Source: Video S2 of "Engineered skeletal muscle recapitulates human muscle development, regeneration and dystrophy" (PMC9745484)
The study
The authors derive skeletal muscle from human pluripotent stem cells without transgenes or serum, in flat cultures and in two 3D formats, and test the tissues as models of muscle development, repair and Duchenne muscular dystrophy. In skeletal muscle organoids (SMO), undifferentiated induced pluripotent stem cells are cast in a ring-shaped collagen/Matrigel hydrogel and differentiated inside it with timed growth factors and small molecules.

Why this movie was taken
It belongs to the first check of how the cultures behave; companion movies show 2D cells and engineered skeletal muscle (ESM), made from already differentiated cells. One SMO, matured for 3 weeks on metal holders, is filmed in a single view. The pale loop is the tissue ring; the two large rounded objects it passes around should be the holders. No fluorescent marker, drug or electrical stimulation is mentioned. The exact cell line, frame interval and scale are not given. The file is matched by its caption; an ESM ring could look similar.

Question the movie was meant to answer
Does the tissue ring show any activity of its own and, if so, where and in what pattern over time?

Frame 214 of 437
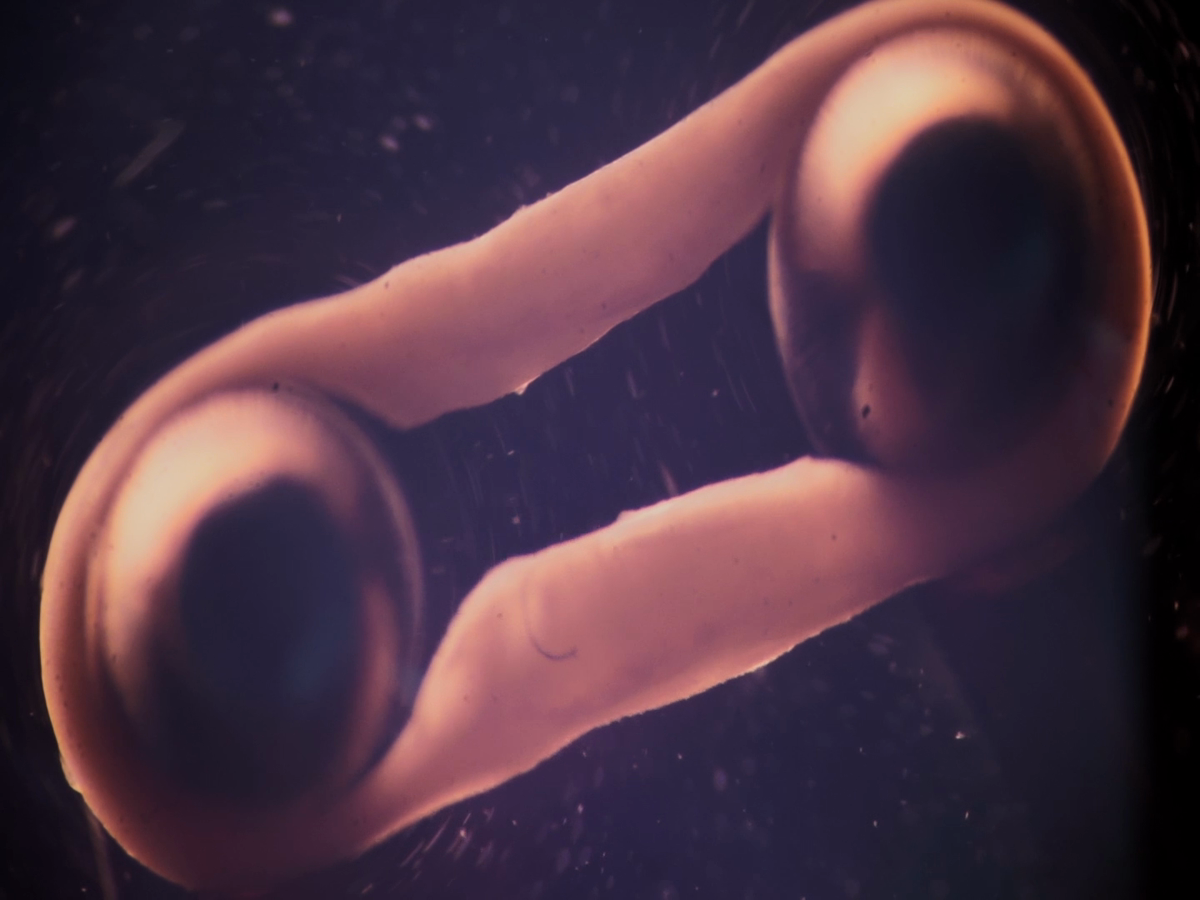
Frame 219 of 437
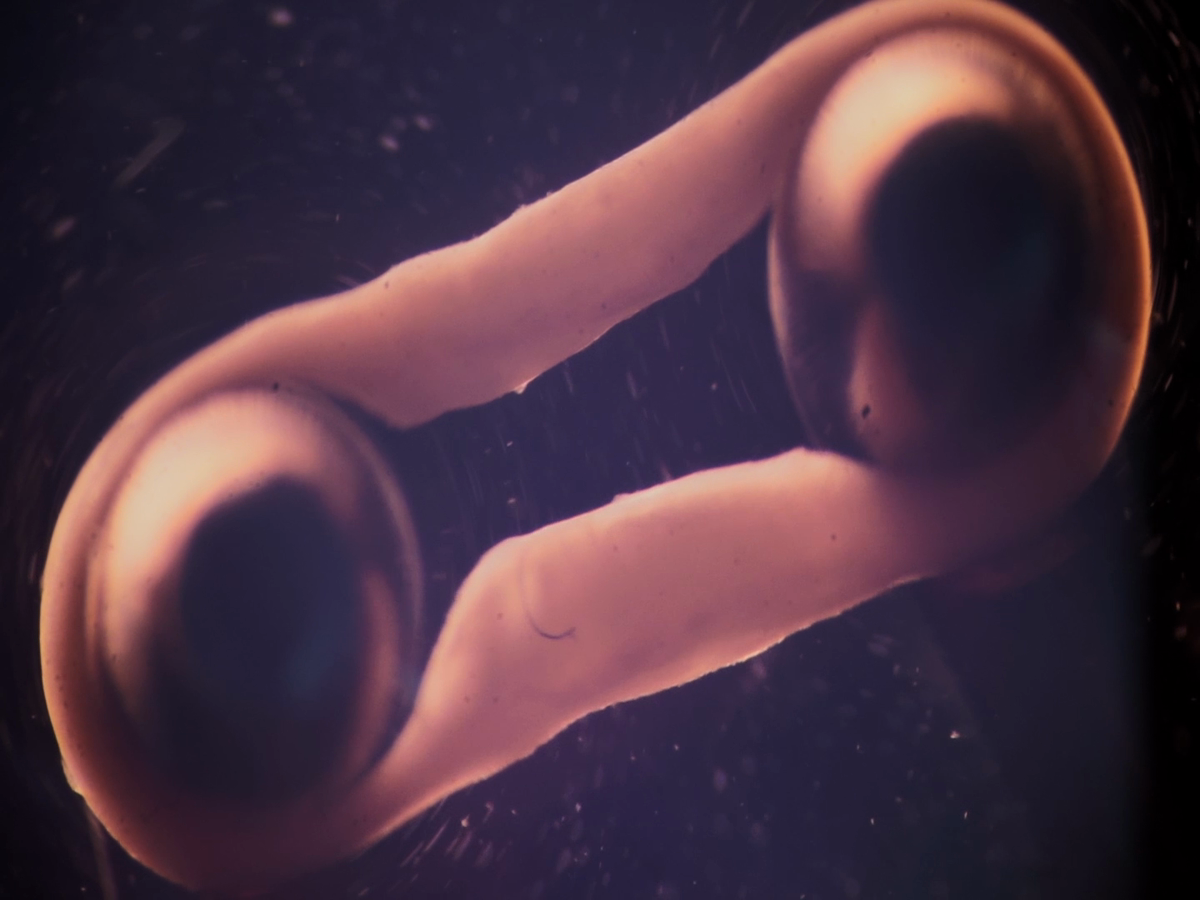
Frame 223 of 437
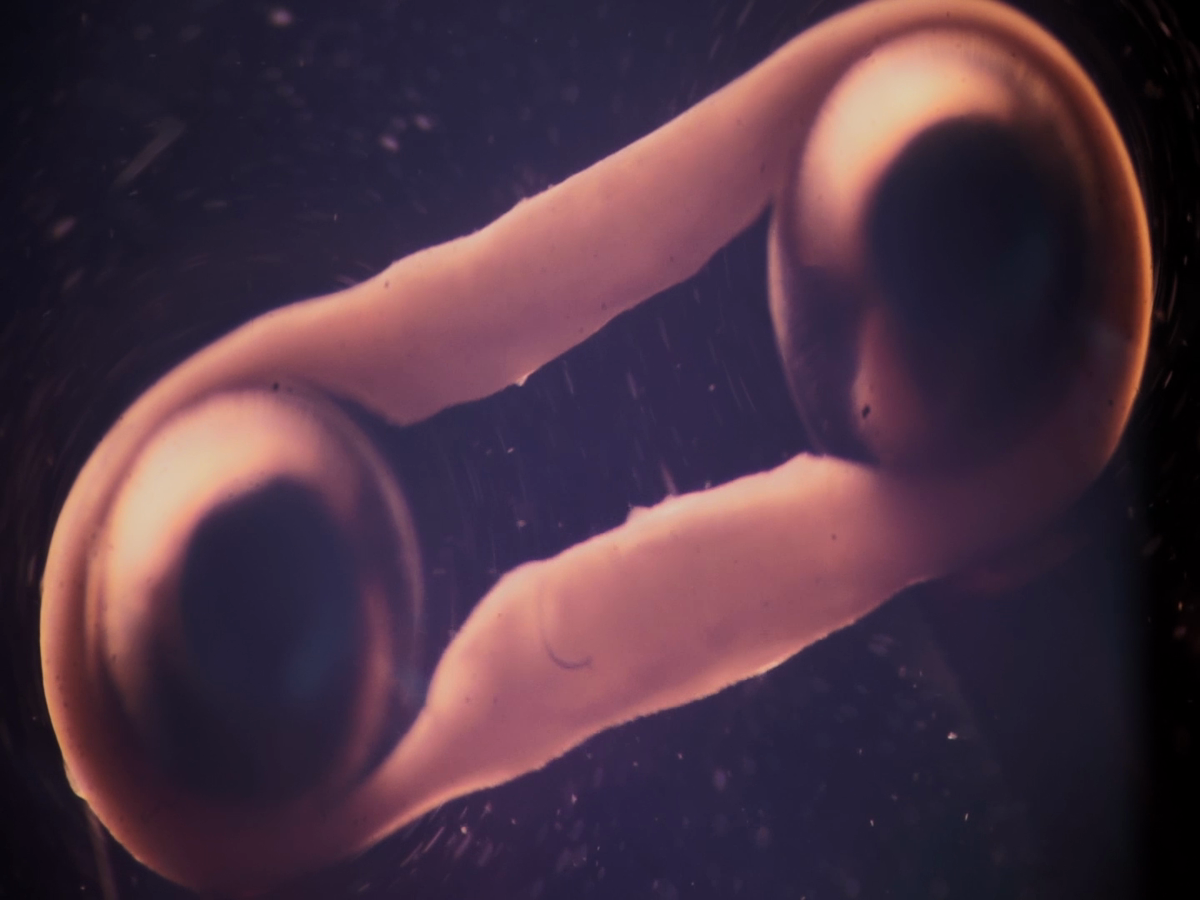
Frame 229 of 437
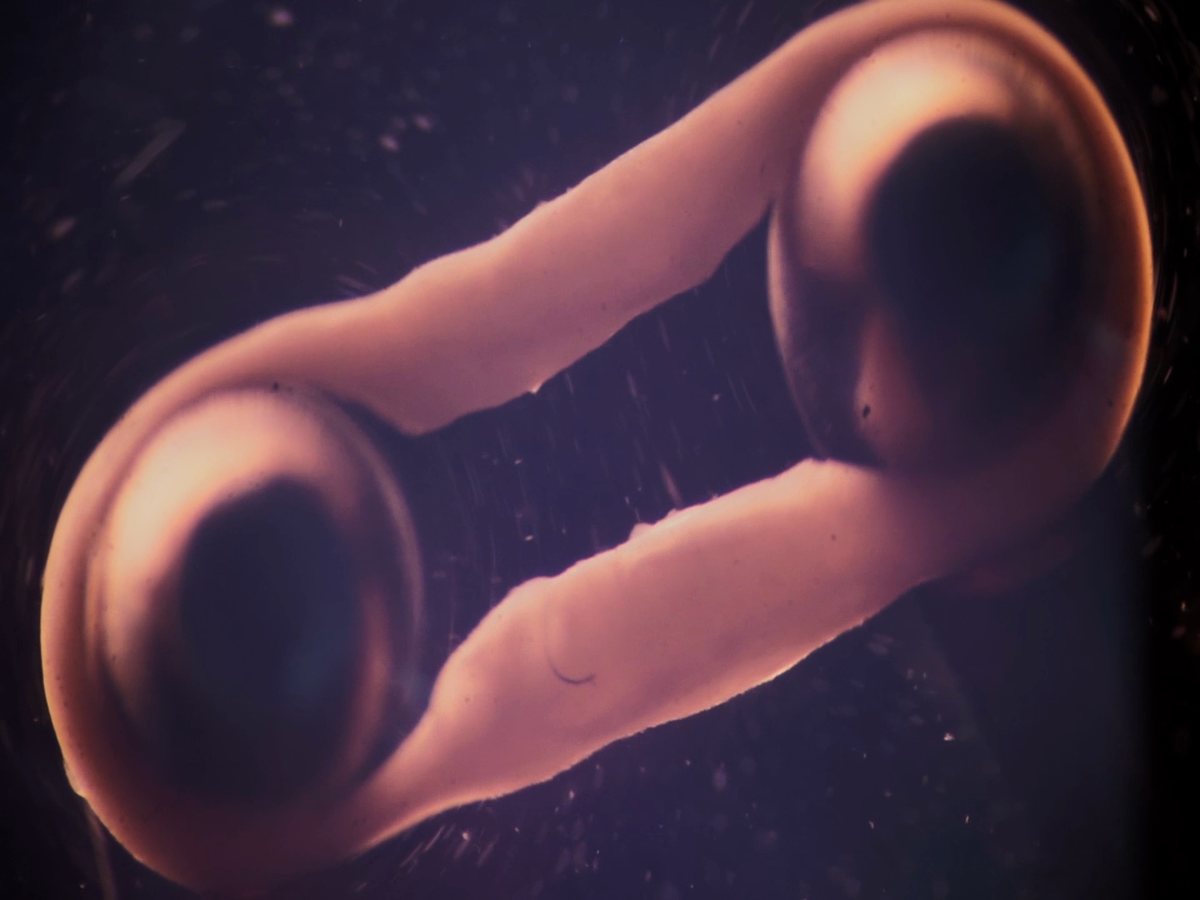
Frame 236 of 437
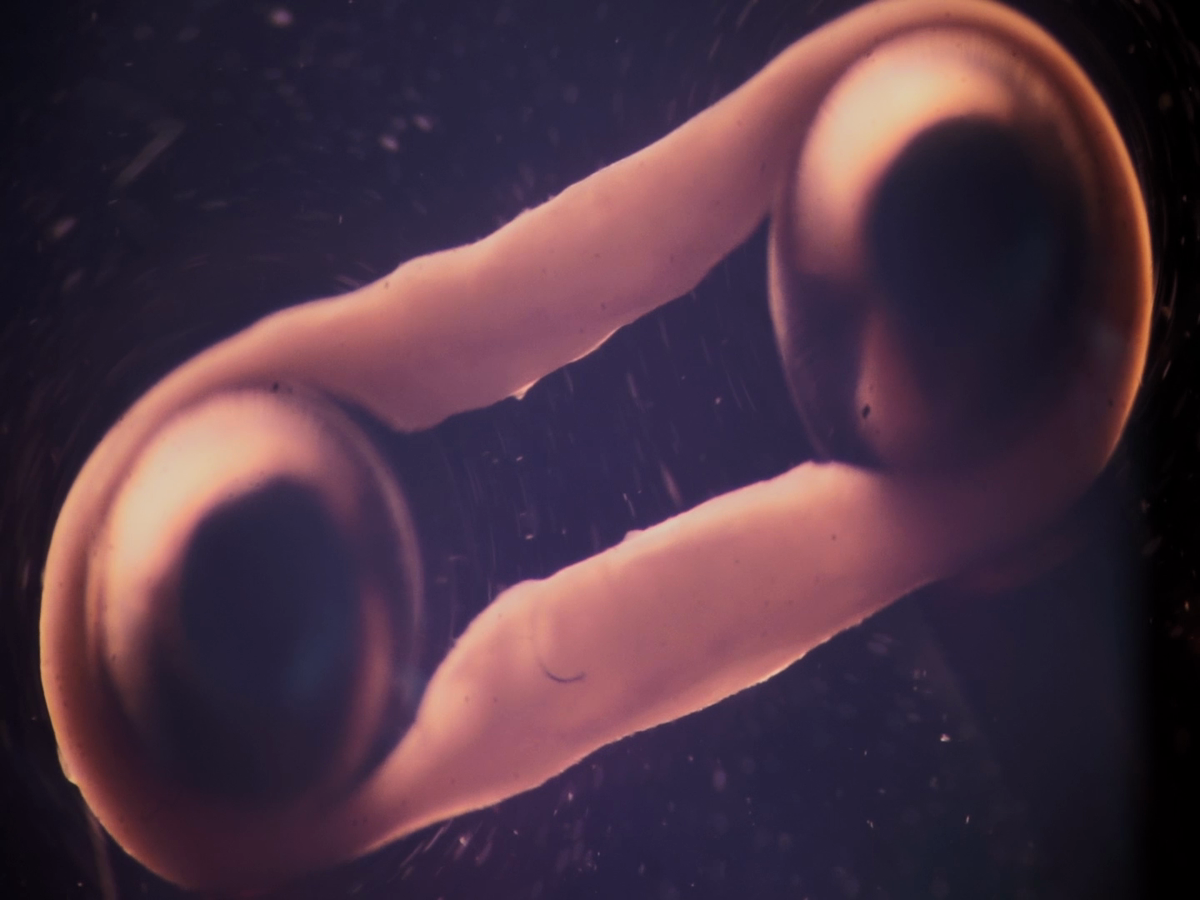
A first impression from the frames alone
Movement may circulate around the closed ring, so that one lap sets the interval between contractions. Seen: the lower arm moves first (about 211). The upper arm's far part follows (about 221), then the tissue by the near holder (229-236), and the lower arm goes inward past rest again (about 238). The second cycle has the same order: lower arm (peak about 246), far part of the upper arm (about 253), near-holder end (264-268), lower arm inward again (272 on). The next inward swing therefore starts just after movement has reached the near holder. Inference: this resembles a re-entrant loop, in which activity returning to its start re-triggers it and the burst ends when a lap fails. Established knowledge: re-entry is well known in rings of cardiac tissue, but mature skeletal fibres are electrically separate. Relay here would need immature coupled cells, neurons or stretch-triggered firing. Two laps cannot prove it, and mechanical coupling could mimic it.

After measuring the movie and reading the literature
Ordered shortening in a lab-grown muscle ring
In the single burst filmed, one arm of a lab-grown human muscle ring contracts first and shortening then runs along the other arm, twice in two cycles, but a full circuit of activity round the ring was not shown.

What a claim of circulation needs cannot be tested here: no calcium or voltage was recorded, the loop was not opened, and the bends, about half the ring, are hidden. It rests on one ring, one burst and two cycles.

The three-week skeletal muscle organoid ring is quiet except for a burst near frames 210-292. The holders stay still, so the tissue itself moves. The first reader's broad order of movement is right, but swing is a poor sign of activity, because stretched tissue swings too. I therefore tracked surface patches and measured local shortening. An earlier dense-flow analysis found no direction (p=0.55); it was set aside because it misjudged motion along the arm against a visible mark.

What is seen: the lower arm contracts first. The upper arm hardly moves for about nine frames, then starts sharply and shortens from far to near in 2 of 2 cycles (Spearman 0.81 and 0.98). A third, weaker lower contraction is not followed by the upper arm, and the burst ends. Simple pulling should have moved the upper arm when the lower arm pulled hardest, so delayed excitation of the upper arm is likely, though inferred. Its sharp start coincides with the lower arm's fast recoil, so a mechanical share remains.

What speaks against a closed circuit: in the lower arm the expected near-to-far order holds in 0 of 2 cycles when all segments are used, and in 1 of 2 if one antiphase segment is left out after the fact. At the far bend the upper end is shortest two to three frames before the lower end, the reverse of the prediction, in 2 of 2 cycles. At the near bend the order is forward by one and six frames, but by start of shortening in only 1 of 2. The whole-ring index favours forward (0.50 against 0.15, p=0.042), yet neighbouring segments are not independent and this was the second analysis.

For re-entry: interval and transit lengthen together, and the burst ends when a pass fails, but with two cycles this is weak. A rhythmic starter in the lower arm, or separate regions firing in sequence, fits as well or better. Neurons occur in these cultures; that they carry the signal is untested.

The engineered ring in Video S3 gives only single twitches, 2 of 2, with short delays between arms. The paper's passages and Figures 1 and 3 report no spontaneous pattern. Circulating waves are known in human cardiac rings (PMC7070090). What is left as new is an ordered, delayed shortening in one skeletal ring.

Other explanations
1) Re-entry round the closed ring, about 0.15. For: forward index (p=0.042, optimistic); upper near-end shortening coincides with the next lower shortening; lower-arm interval 25 then 36 frames while upper transit goes from 14-17 to 20; the burst ends when a pass fails. Against: tests (c) and (d) above; bends (about half the ring) crossed in few or negative frames while each arm takes 10-20; first spread must be one-way with no visible reason; lower-arm order not significant over all segments.
2) Two or more regions, perhaps separately innervated, firing in a fixed alternating sequence, about 0.25. For: near-zero or negative bend delays; near-half and far-half groups alternate in the first analysis; neurons occur in these cultures. Against: graded order within the upper arm in 2 of 2 cycles. Motion cannot separate it.
3) Mainly mechanical transmission and recoil, about 0.15. For: segments are in series between fixed holders; segment s=170 is in antiphase; several near-end shortenings are only 1-3% and may be recoil; upper-arm start coincides with fast lower-arm recoil at 222 and 250-251. Against: late sharp onset, shortening up to about 10% past rest.
Rejected: drift, holder motion, repeated frames.

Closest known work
Nearest opened: PMC7070090 (passages), human iPSC-cardiomyocyte rings with spontaneous re-entrant waves, calcium imaged, 2.4-3.3 Hz, about 2 cm/s. Same: closed human stem-cell-derived muscle ring. Differs: cardiac, waves measured directly, sustained for days. Left as new: only an ordered, delayed shortening of two arms in one skeletal ring, in one burst; circulation is not shown.
PMC8346474 (passages): human sensorimotor organoids; spontaneous muscle contractions blocked by curare and botulinum toxin. Same: mixed neuron-muscle human culture. Differs: no ring, no travelling order in the passages read.
PMC5760720 (passages): hPSC skeletal bundles contract spontaneously with calcium transients; no travelling order in the passages read.
Seen as abstract only, not opened: PMC7031392 (model of circulating waves in cardiac rings), PMC6946709 (ring-shaped engineered heart tissue), PMC4337710 (myobundles contract spontaneously).
Searches for circulation or propagation in engineered skeletal muscle returned none; these cover open titles and abstracts only.

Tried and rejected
Dense TV-L1 flow strain suggested near-half versus far-half alternation with no direction (p=0.55); set aside because its along-arm displacement disagreed with patch tracking and with the visible mark. The arm onset times taken from it are used only for when motion starts, and agree with patches for the upper arm. First patch run lost the fast lower arm (6 patches kept); repeated with predictive search. Bend rims not trackable. Bootstrap (forward minus backward 0.04-0.36) resamples patches, not cycles, so it does not stand for replication. Seconds and mm/s not given: frame interval and scale unknown.

